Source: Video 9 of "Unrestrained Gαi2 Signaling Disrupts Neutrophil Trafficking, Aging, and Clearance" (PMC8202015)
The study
The authors use mice whose neutrophils carry the G184S mutation in the G-protein subunit Gαi2. It stops RGS proteins, which normally shorten Gαi signalling, from binding Gαi2. They test what this does to neutrophil behaviour in several organs.

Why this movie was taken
It gives close-up views of neutrophils in the liver during inflammation. Irradiated mice were reconstituted with G184S bone marrow, given a sublethal intravenous dose of concanavalin A (ConA, 2.5 mg/kg), and imaged live by confocal intravital microscopy about 3 h later. Green: neutrophils (injected Alexa Fluor 488 anti-Gr-1 antibody). Blue: sinusoid vessels (anti-CD31). Two panels show separate fields, each with its own clock starting at 0. The left runs about 26 min, the right about 40 min by its clock. The label "G184S (+ ConA)" is printed on the left panel and probably applies to both; the available caption for the right is cut off, and its cells look more yellow-green for an unstated reason. Scale bars 15 µm.

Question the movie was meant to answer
How do individual neutrophils look and behave inside liver sinusoids after ConA, and do their shape and integrity change over time?

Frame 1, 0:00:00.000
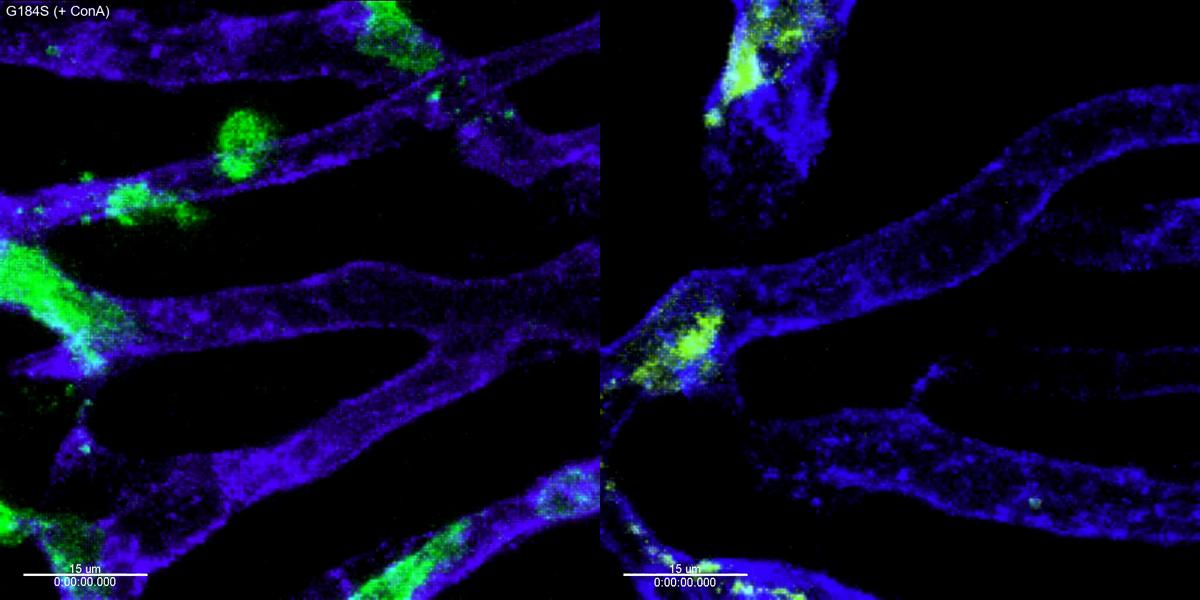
Liver sinusoids are narrow capillaries through which blood flows between plates of hepatocytes, here the unlabelled dark areas framed by the CD31-positive endothelium. The vessels are roughly 7-10 µm wide, about one neutrophil across, so a neutrophil must deform to pass and can easily lodge. ConA is known to activate T cells, Kupffer cells and endothelium, which then recruit neutrophils. Neutrophils sense many chemoattractants through Gαi-coupled receptors, and RGS proteins normally end each signal by speeding GTP hydrolysis. G184S Gαi2 escapes that brake, so signalling should be stronger or longer. The movie tests how such cells behave and whether they stay intact.

About 3 h after ConA, Gr-1-labelled cells already occupy several sinusoids. One elongated cell, or perhaps two abutting cells, fills the lumen at a branch point, as expected of cells squeezed into or stuck in a capillary. Another is compact and rounded and bulges past the CD31 outline; a single view cannot say whether it has left the vessel. Small Gr-1-positive specks lie apart from the cell bodies in both fields. They could be shed membrane, cell debris or parts of cells out of focus, so fragmentation is only a possibility. Whether the cells are arrested or crawling needs later frames.

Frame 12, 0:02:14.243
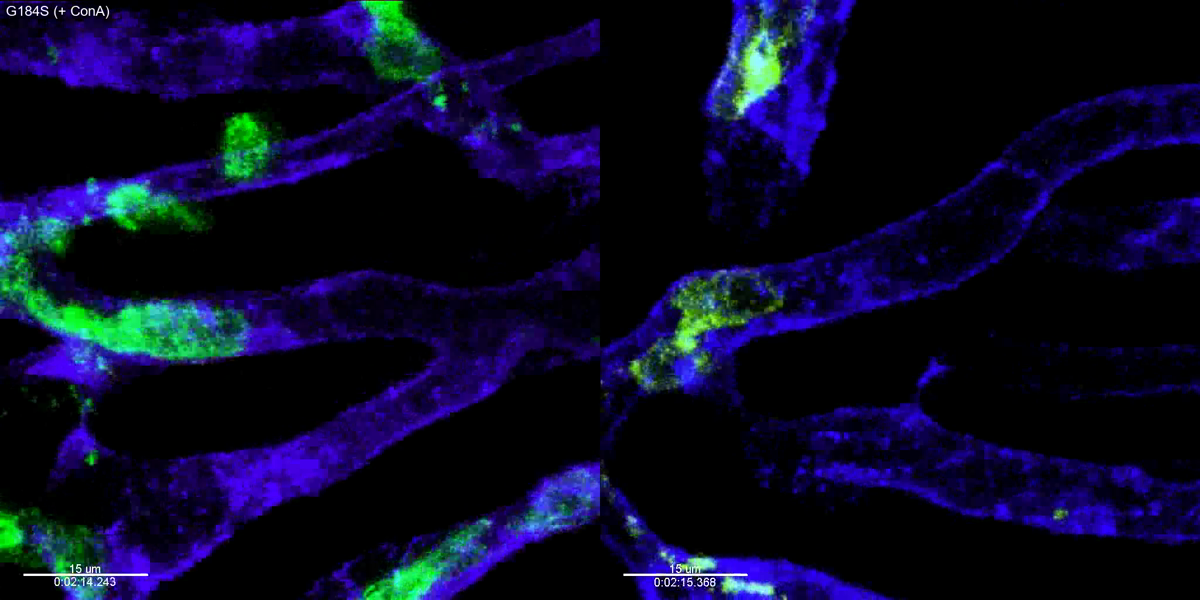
Some of these neutrophils are migrating, while others stay put. The elongated cell at the left-field branch point pushes its front about 15 µm into the middle sinusoid in the first 75 s or so. It then stops and draws back slightly, as its tapered front becomes blunt and fills the lumen. Its rear thins into a stalk around the bend, and Gr-1 signal fades from the side branch, as if the cell had probed both paths and kept one. Passive blood flow would be far faster, so this is probably actin-driven crawling with contraction at the rear, although pressure creeping a lodged cell forward is possible.

In the other field, the junction cell extends a lobe several micrometres into the wider sinusoid through a narrow waist, and the upper cell reshapes with little net travel. The rounded cell and its neighbour barely shift, suggesting adhesion or trapping. No cell visibly breaks apart. Mutant Gαi2 therefore does not abolish polarised movement, but without a wild-type cell these frames cannot show whether it alters it.

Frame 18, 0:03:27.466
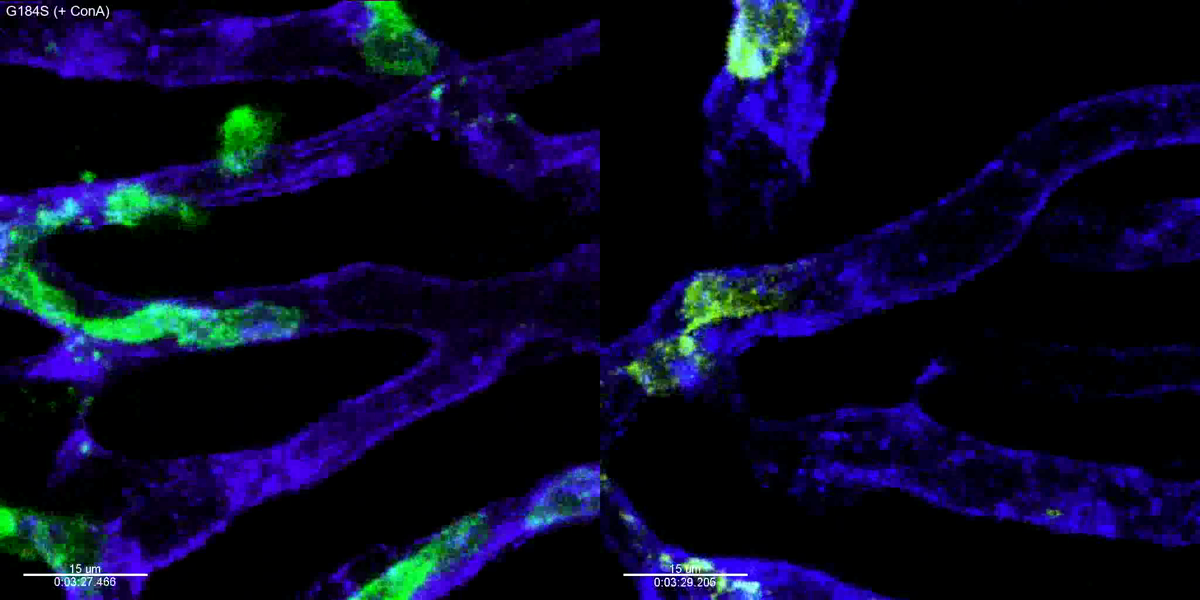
The left-field branch-point neutrophil is crawling again after its pause. Its blunt front sends out a slim, weakly labelled protrusion at about 2:38, which then widens into a new leading lobe. The tip gains about 6 µm over the interval, roughly 5 µm/min, and the body narrows so that it no longer fills the lumen. This stop-and-go advance fits bursts of actin-driven protrusion better than a plug pushed by pressure. Behind it, the cell thins to a narrow neck at the bend, while Gr-1-positive material stays upstream. This could be a stretched, still-adherent rear or a second cell following, and no clean break is visible.

In the other field, the upper cell pulls its lower end back by about 5 µm, and Gr-1 signal gathers brightly there, probably a contracting rear. The junction cell's waist thins to a thread carrying a bright bead, with both lobes nearly in place, so it is under strain or is two touching cells. The rounded cell stays put.

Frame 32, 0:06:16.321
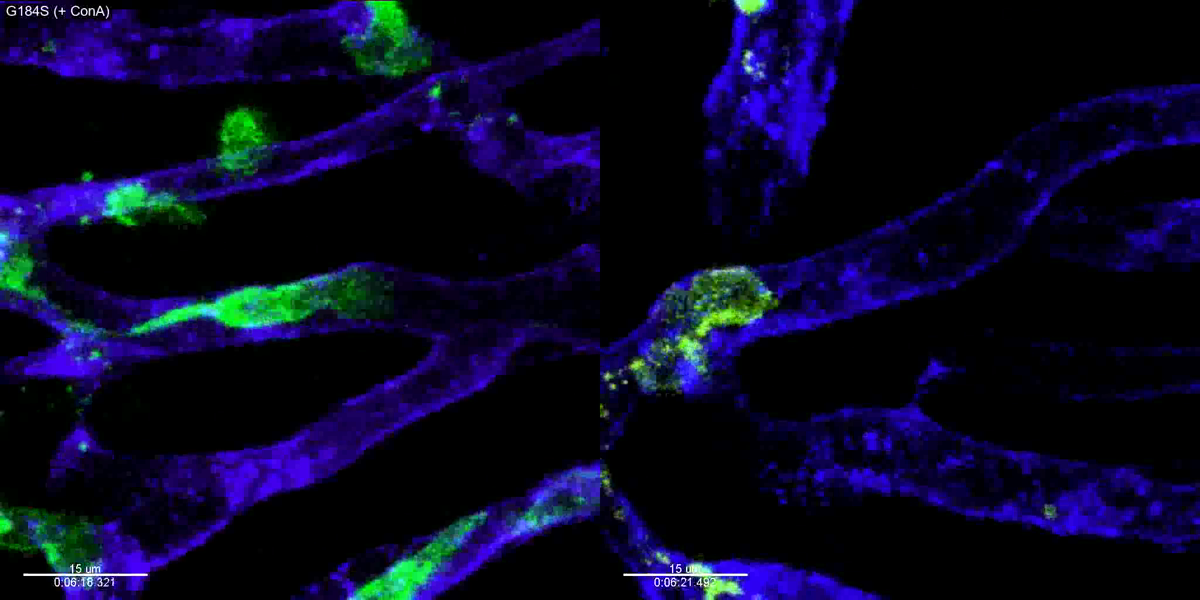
The left-field neutrophil releases its rear and keeps crawling. By about 4:28 a gap, crossed at most by a faint strand, opens at the narrow neck. The front then moves on, gaining about 11 µm over the interval (roughly 4 µm/min), and the trailing part thins into a tapering tail, probably a still-adherent rear dragged behind a contracting body. The material upstream briefly pushes a lobe into the bend, then withdraws about 8 µm the other way. Such independent movement makes two abutting cells likelier than my earlier reading of one neutrophil probing both branches, though one cell torn in two is not excluded.

In the other field, the upper neutrophil withdraws about 8 µm more, leaving Gr-1-positive specks where its rear had been. They are probably membrane shed from adhesive sites, or out-of-focus retraction fibres. The junction cell's upper lobe stretches forward, then recoils and rounds up without net advance, while the lower lobe looks increasingly granular, so its integrity is uncertain. The rounded neutrophil stays anchored.

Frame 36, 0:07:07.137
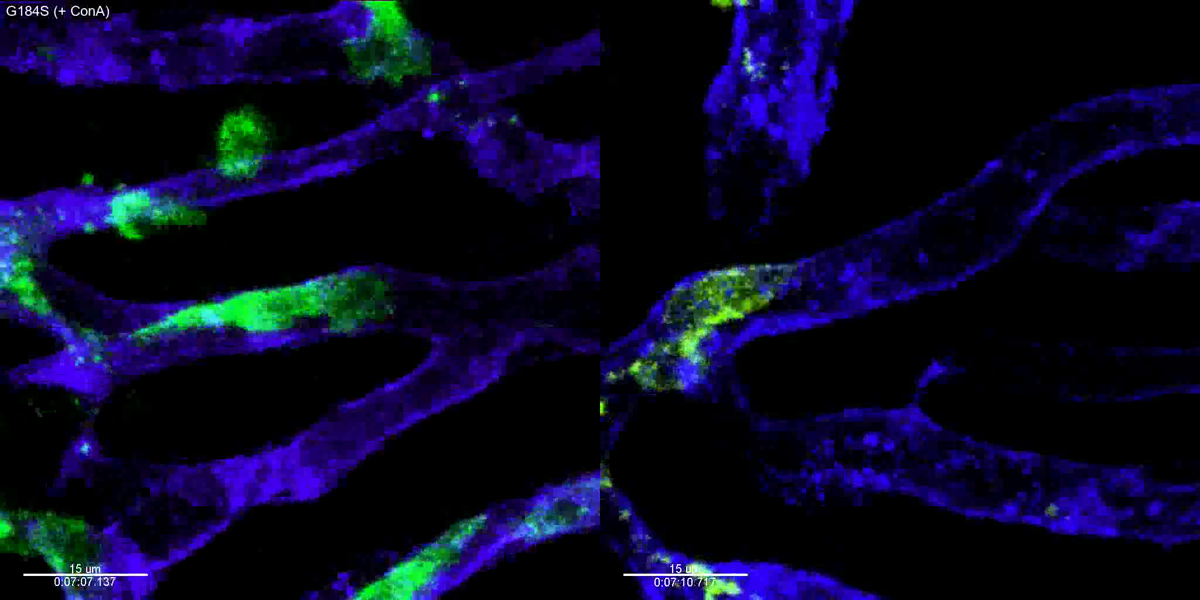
The left-field neutrophil pauses again without letting go at either end. Its front and its tail tip gain almost nothing in about 50 s, while the body loses its bulge and the thin tail thickens into a wedge. This is probably a relaxation of rear contraction, letting cytoplasm spread back along a cell still gripping the wall, although a change in focal depth could contribute.

In the other field, the junction neutrophil probes instead. Its upper lobe first rounds up with a fine spike ahead. Between 6:46 and 6:58 the lobe then pushes about 6 µm along the same path and tapers. That burst fits rapid actin growth, or a pressure-driven bleb. The bright bridge to the granular lower lobe persists, so the strain has not torn it, which slightly favours one stretched cell over two. The upper neutrophil withdraws nearly out of view, leaving its specks fixed in the vessel, as expected of material left behind. The rounded neutrophil remains anchored.

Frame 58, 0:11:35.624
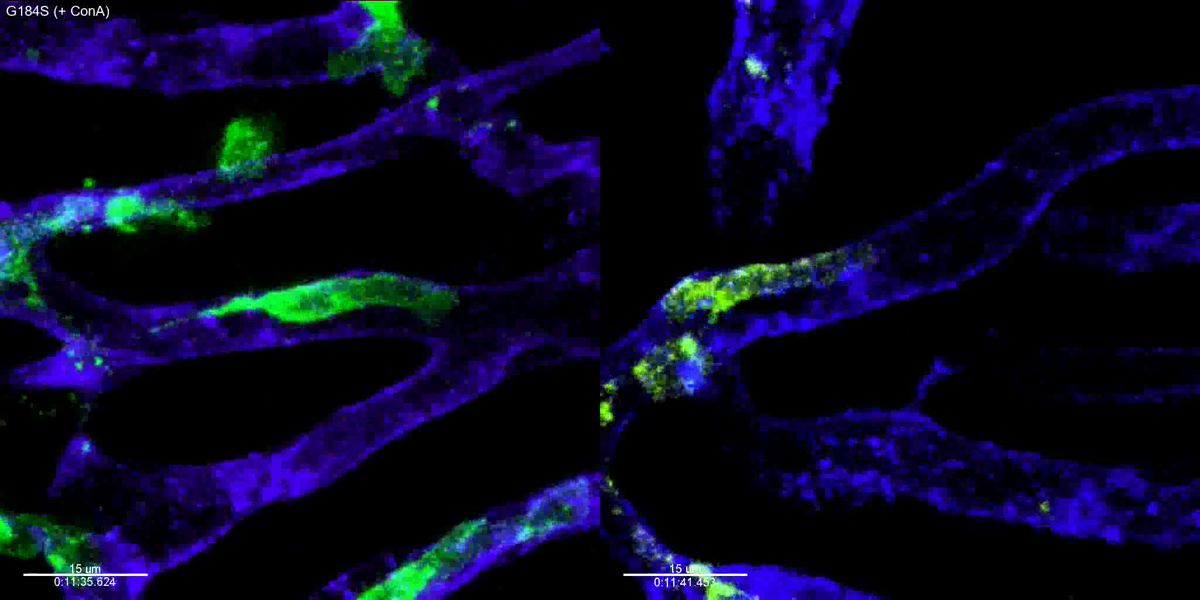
The left-field neutrophil resumes crawling in one burst. Its front gains about 7 µm between 7:07 and 8:32, then stalls for the remaining three minutes. The body stays compact while the wedge behind it is drawn into a thread, probably a membrane tether on a lingering adhesion. Later the visible end of the thread retreats a few micrometres, consistent with slow rear release, though dim membrane may simply be dropping out of detection.

In the other field, the junction neutrophil's upper lobe extends about 8 µm, recoils by 9:26, then extends again into a slender, weakly labelled protrusion. These cycles suggest repeated actin growth and contraction without firm grip, since the lobe's rear barely moves. The bridge thins and is gone by the end, leaving a gap beside the stationary granular lobe. This removes my earlier support for one stretched cell: either two cells have separated or one has torn, leaving a fragment. The rounded neutrophil remains anchored.

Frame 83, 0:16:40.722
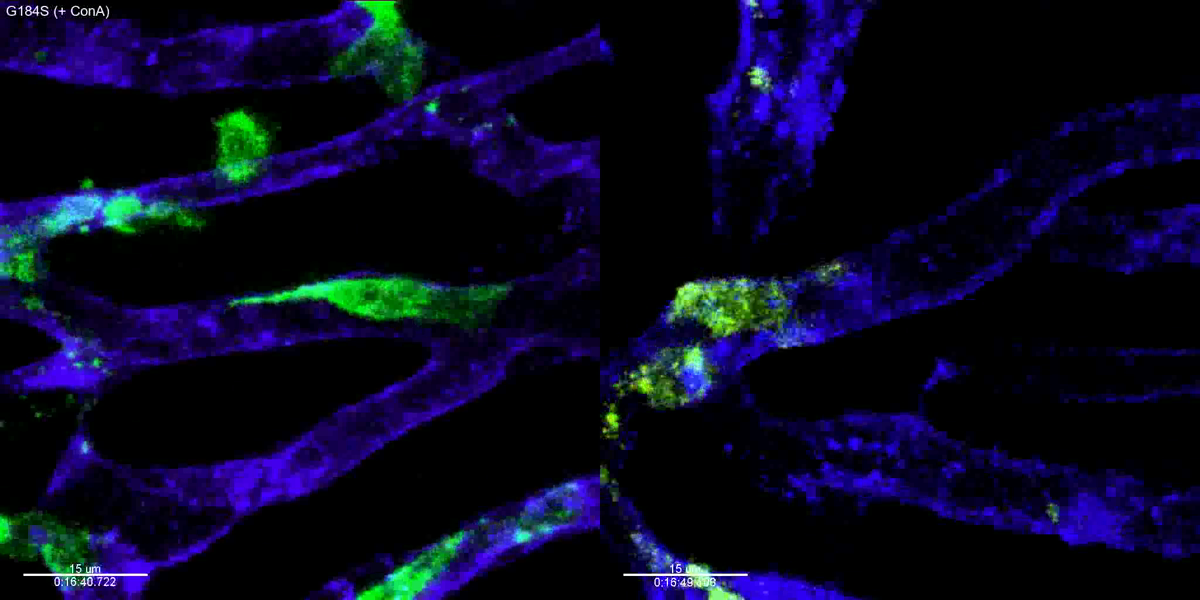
The left-field neutrophil completes another crawl cycle, front first and rear second. Its front gains about 5 µm by 13:13, then nearly stalls, while the tail tip is drawn in about 7 µm by 14:14 and only creeps after that. The cell thus shortens into a fuller body, consistent with a lingering adhesion finally giving way to rear contraction. Upstream, Gr-1-positive material pushes a lobe into the bend at about 13:13 and later withdraws it, again behaving like a separate cell. The rounded neutrophil flexes its vessel-facing end but stays anchored.

In the other field, the upper lobe at the junction pulls in its slender protrusion by about 10 µm within 50 s and swells across the lumen, probably as cytoplasm returns to the body. It broadens forward, then sends a pointed process along one wall by 15:51. By the end, an isolated Gr-1 patch sits near where the tip had been. This may be shed membrane, or a tip whose link is too thin or out of focus to detect. The lobe's rear stays fixed and the granular lobe remains separate.

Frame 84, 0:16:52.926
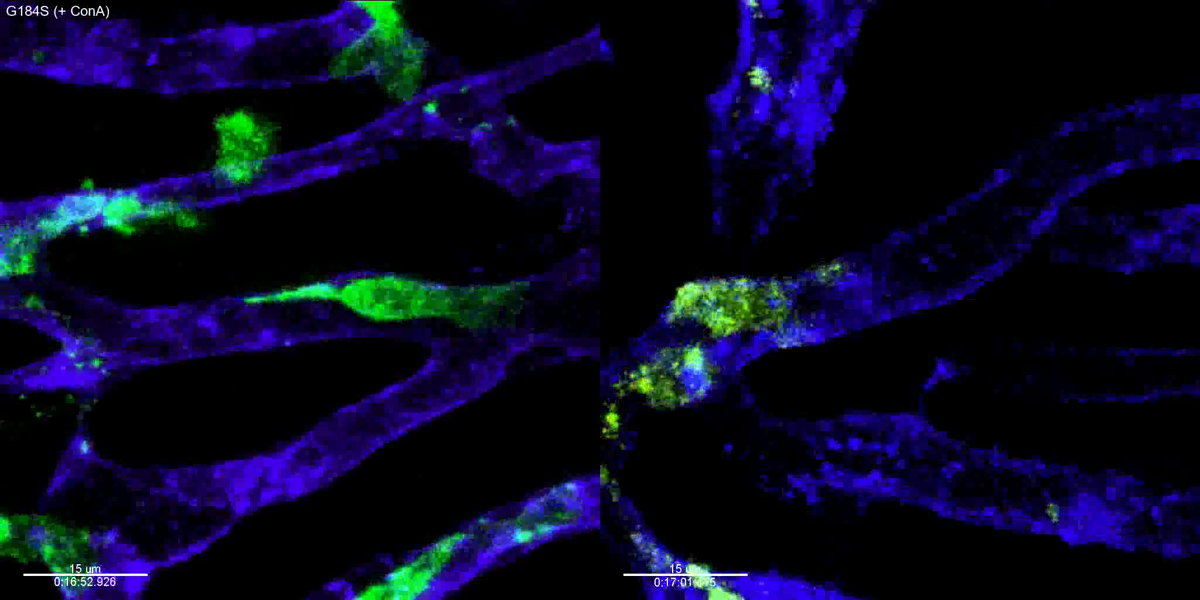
The left-field neutrophil moves as a whole: its front, body and tail tip each advance about 2 µm from one newly acquired image to the next. New images come about every 20 s although the clock ticks every 12 s, so the speed is nearer 6 µm/min, a little above its earlier bursts of about 5 µm/min. Front and rear had mostly taken turns until now, so this near-simultaneous shift suggests that the tail's grip gave way while the front was protruding, with contraction carrying the body forward. The front extends along one wall at the mouth of a joining sinusoid as a weakly labelled lobe, probably thin or partly outside the focal plane.

At the same time, a neck sharpens between the rounded body and a thicker stretch of tail. This may be local contraction, or cytoplasm left in the tail as the body pulls ahead. The tail stays connected and moves with the cell, so this is not fragmentation.

The rounded neutrophil does not visibly change. The right field shows the same image as before, so its cells cannot be judged over this step.

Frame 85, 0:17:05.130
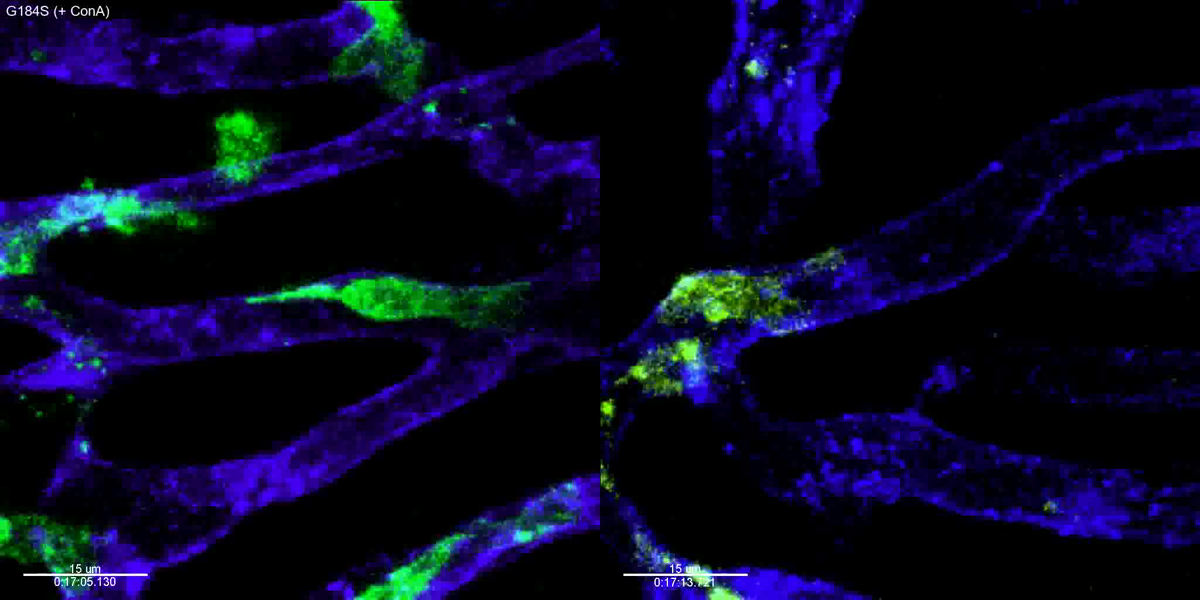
The left-field neutrophil gives no new information here: the image is effectively the last one shown again, so its unchanged front, body and tail cannot show whether the recent step was a brief jump or the start of faster migration. The thick stretch of tail behind the neck and the rounded neutrophil are likewise unchanged only because nothing new was recorded there.

The right field is freshly imaged. The upper junction neutrophil appears to spread slightly, with its rear tapering along the wall and its faint front broadening by about 1 µm. A patch of Gr-1 on its lumen-facing side also brightens into a compact spot, which could be gathered membrane or a small bulge. However, the vessel walls and specks shift by a similar amount, about 0.8 µm, so tissue movement and a change of focal depth could explain all of this. The isolated patch ahead persists, and neither it nor the granular lobe shows new fragmentation.

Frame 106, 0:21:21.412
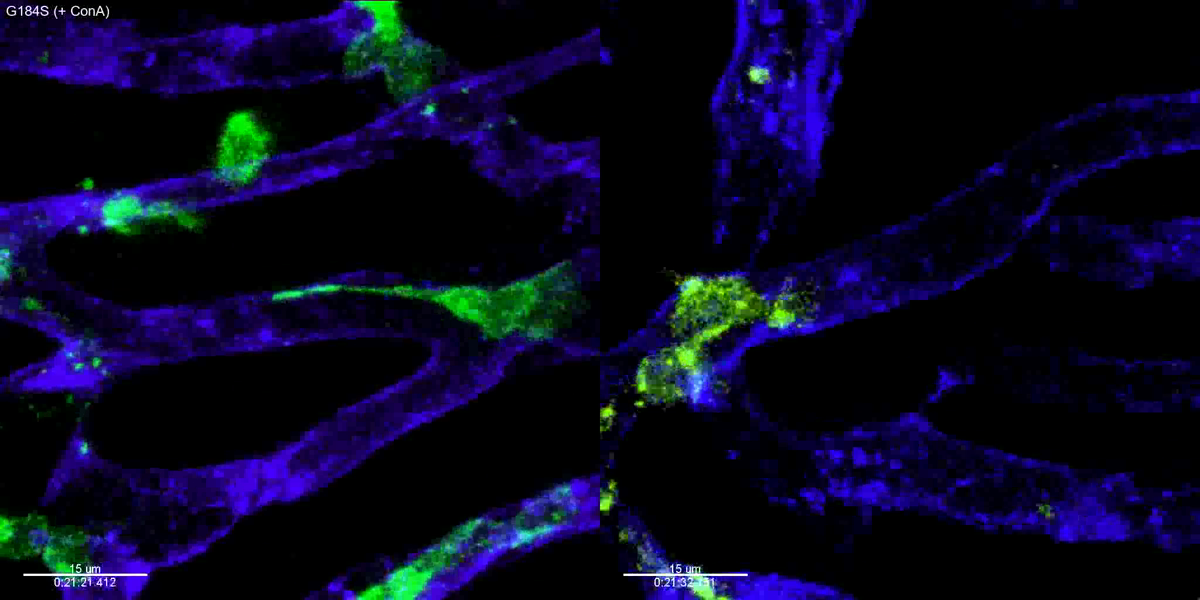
The left-field neutrophil crosses the mouth of the joining sinusoid, apparently sampling both routes. Its weakly labelled front broadens across the branch and pushes a lobe toward the side vessel. By about 19:56 this lobe coexists with one along the original path; the side lobe then shrinks while the other advances, a net gain of about 7 µm. Competing actin fronts, one winning, would explain this. The body moves forward about 10 µm but the tail tip only about 3 µm, drawing the tail into a long intact tether, probably still adherent. Upstream Gr-1-positive material clears from the bend by 19:56, leaving a compact neighbouring cell in place.

In the other field, a process from the upper neutrophil reaches the isolated patch at about 18:02, then both disappear, so that patch was more likely a cell tip than shed debris. The body swells and extends again, and a bright strand finally links it to the granular lobe: renewed contact, or a bridge I wrongly called lost.

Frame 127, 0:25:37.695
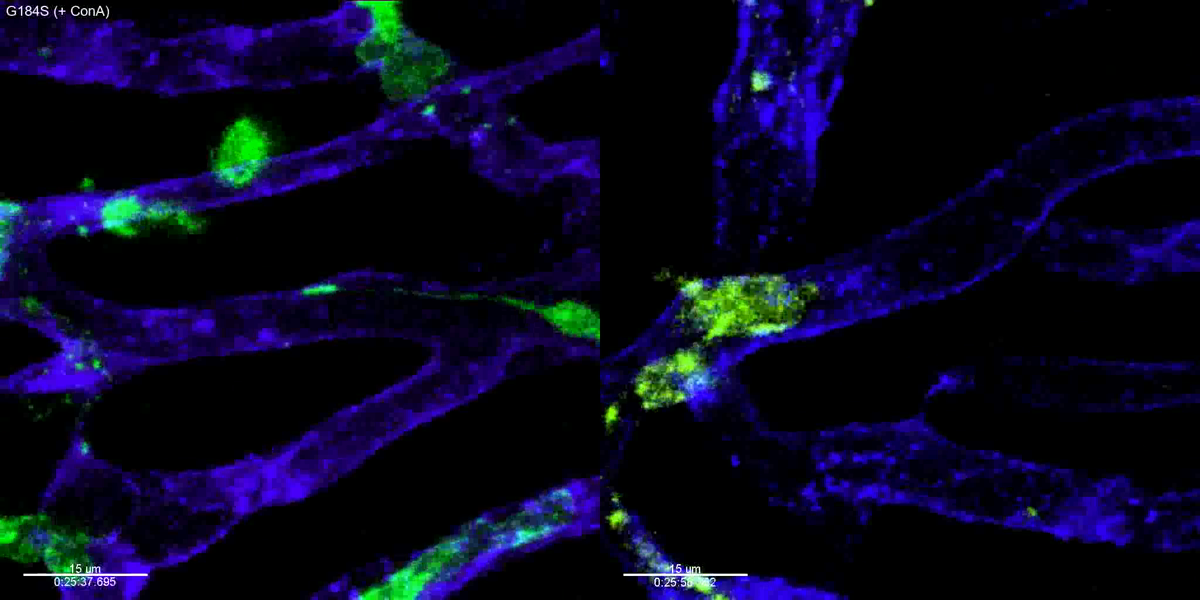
The left-field neutrophil commits to its original path and pulls hard on a tail that lags behind. The side lobe is gone by 23:36 and the body tapers into the onward sinusoid, its front leaving the field. The body's rear advances about 12 µm (roughly 3 µm/min), whereas the Gr-1-bright tail tip creeps about 3.5 µm, then stays fixed from 24:12. The tail thins to a faint tether nearly 30 µm long, and by the end a gap separates it from the bright tip. This is probably a stubborn adhesion resisting traction, and may be the start of membrane shedding, but a strand too thin to detect could still connect them.

In the other field, the upper neutrophil fills in its front, merging with the bright patch ahead by 22:58 and spreading about 15 µm along the lumen. Its strand to the granular lobe disappears, then a pointed process nears it again. Such intermittent contact favours two cells. The granular lobe and rounded neutrophil stay anchored.

